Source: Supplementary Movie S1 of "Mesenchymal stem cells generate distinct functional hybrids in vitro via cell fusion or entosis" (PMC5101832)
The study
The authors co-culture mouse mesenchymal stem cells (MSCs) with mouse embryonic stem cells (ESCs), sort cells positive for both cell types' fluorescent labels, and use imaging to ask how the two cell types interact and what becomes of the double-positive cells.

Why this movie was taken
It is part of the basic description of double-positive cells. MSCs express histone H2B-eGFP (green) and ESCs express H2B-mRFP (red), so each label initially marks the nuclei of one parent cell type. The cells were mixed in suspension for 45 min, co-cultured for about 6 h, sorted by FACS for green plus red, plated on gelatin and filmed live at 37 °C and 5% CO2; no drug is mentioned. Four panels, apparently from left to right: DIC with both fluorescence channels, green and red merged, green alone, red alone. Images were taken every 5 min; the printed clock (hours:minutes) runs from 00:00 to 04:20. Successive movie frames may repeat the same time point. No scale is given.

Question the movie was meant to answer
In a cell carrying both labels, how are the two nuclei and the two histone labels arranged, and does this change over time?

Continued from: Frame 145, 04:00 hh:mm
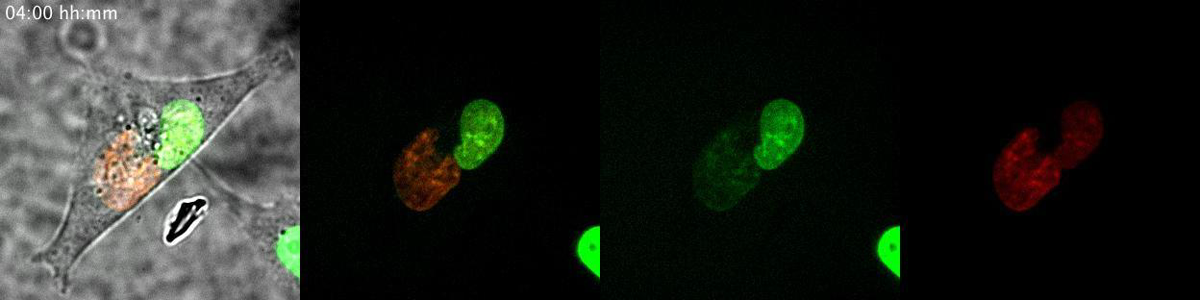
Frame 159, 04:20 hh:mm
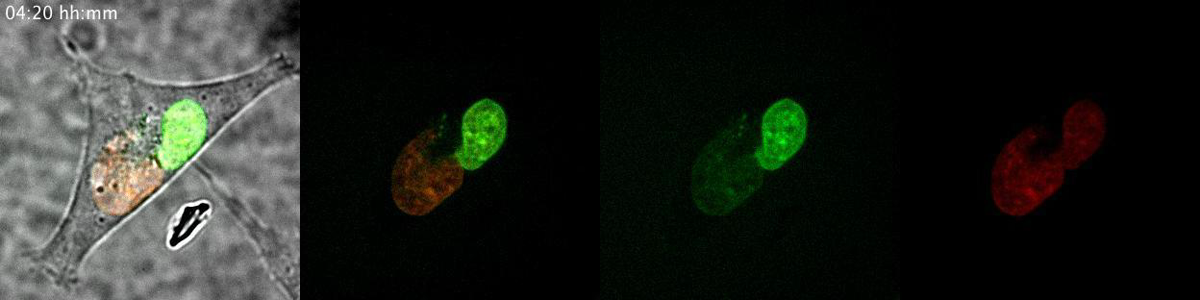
The movie ends with two intact interphase nuclei in one cell, still meeting only at a narrow contact beside their shared pocket of organelles. The MSC nucleus's waist shallows, leaving a smoother oval, and the ESC nucleus's sharp-edged notch softens as its outline rounds and regains area, so the indentations remain reversible. Faint eGFP-channel puncta line the pocket at 04:20, again probably vesicles or lysosomes.

The edge of the flank beside the pocket comes back into view as a distinct arm reaching toward the rounded body, so the triangular outline was probably kept throughout.

H2B-mRFP becomes still more even between the nuclei, with the MSC nucleus at roughly 80% of the ESC level. In this last interval the evening comes mainly from dimming of the ESC nucleus, through bleaching, focus or renewed flattening. Over the whole movie, however, the MSC nucleus has itself more than doubled its H2B-mRFP since its low at about 00:15 to 00:35, while its H2B-eGFP fell by about a third. So the nuclei never fuse, yet ESC-derived histone very probably enters the MSC nucleus. H2B-eGFP in the ESC nucleus shows no relative gain.

The neighbour's nucleus moves out of view while its arm narrows and stays at the hybrid's flank, probably stretched by the departing cell body, with no nuclear label transferred.

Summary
The movie follows what behaves like one hybrid cell, in which an MSC-derived and an ESC-derived nucleus share a cytoplasm and are moved by one cytoskeleton. At 00:00 both nuclei are compact and curve around a granular pocket, probably organelles and perhaps centrosomes. As the cell spreads, both flatten to roughly 1.7 to 1.8 times their starting area by 00:35, and the pocket closes. They part slightly at 00:35 and pack again by 01:05 in a taut triangular cell. By 01:40 the MSC nucleus has swung alongside the ESC nucleus and moulded to it. From about 02:05 to 03:05 the nuclei lose much of that area as the cell draws in; the pocket reopens from about 02:55 and the MSC nucleus folds reversibly. By 04:20 they have flattened again and meet only at a narrow contact. Neither divides nor fuses. Meanwhile H2B-mRFP climbs steadily in the MSC nucleus, whereas H2B-eGFP in the ESC nucleus shows no relative rise.

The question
The movie answers most of it. Two separate interphase nuclei lie in one cell, and they touch, rotate and deform without visible fusion (00:00, 00:20, 01:40, 04:20). Both labels occur in both nuclei from the start, unequally. H2B-mRFP in the MSC nucleus goes from about 15% of the ESC level at 00:35 to 24% at 01:05, 38% at 01:40, 60% at 02:25 and roughly 80% at 04:20. The MSC nucleus itself brightens about 2.3-fold in this label, mostly between 00:35 and 02:25, while its H2B-eGFP dims, so focus and display scaling do not explain the rise. After 02:25 the evening comes largely from dimming of the ESC nucleus, probably partly bleaching. The bright H2B-eGFP neighbour has no mRFP signal, so eGFP bleed-through is not the source. In Movie S3 of the same study, where ESCs are internalized without sharing cytoplasm, mRFP in MSC nuclei stays below a tenth of the ESC level and eGFP in ESC nuclei at a few per cent. Exchange through shared cytoplasm is therefore the best reading, though the fusion event is not shown, this is one cell, and intensities are uncalibrated. Three different images share each clock reading; if images were really 5 min apart, the sequence lasted about 13 h, so rates are uncertain.

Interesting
First, net histone movement looks asymmetric: H2B-mRFP rises in the MSC nucleus, while the ESC-to-MSC ratio of H2B-eGFP stays near one quarter and falls slightly. Newly made H2B-mRFP may still be entering both nuclei, or the MSC nucleus may have more exchange or DNA synthesis; in other work, ESCs induce early DNA synthesis in somatic partner nuclei after fusion (PMC3605571). My confidence is high for the rise, low for its cause. Swapped tags, photobleaching of one nucleus, a translation block and EdU labelling would test it.

Second, nuclear area, and apparently the pocket, follow cell spreading: nuclei are large with a closed seam when the cell is taut, and small with an open pocket at 00:00 and 03:05. In mouse MSCs nuclear and cell areas are tightly coupled (PMC4177564), so spreading probably compresses both nuclei and contraction lets organelles crowd between them. By 04:20 the nuclei are large but the pocket remains open, so spreading alone does not set it. Confocal stacks, centrosome and Golgi markers, and myosin inhibition would test it.

Third, the neighbour's arm appears to touch the hybrid for about two hours without visible transfer of nuclear label, so contact alone may not suffice for fusion. Confidence is moderate for the lack of transfer, low for a barrier to fusion, since the neighbour is probably an MSC and MSC–MSC fusion may be rare. Membrane and cytoplasmic dyes, with fusion rates across cell pairings, would test this.

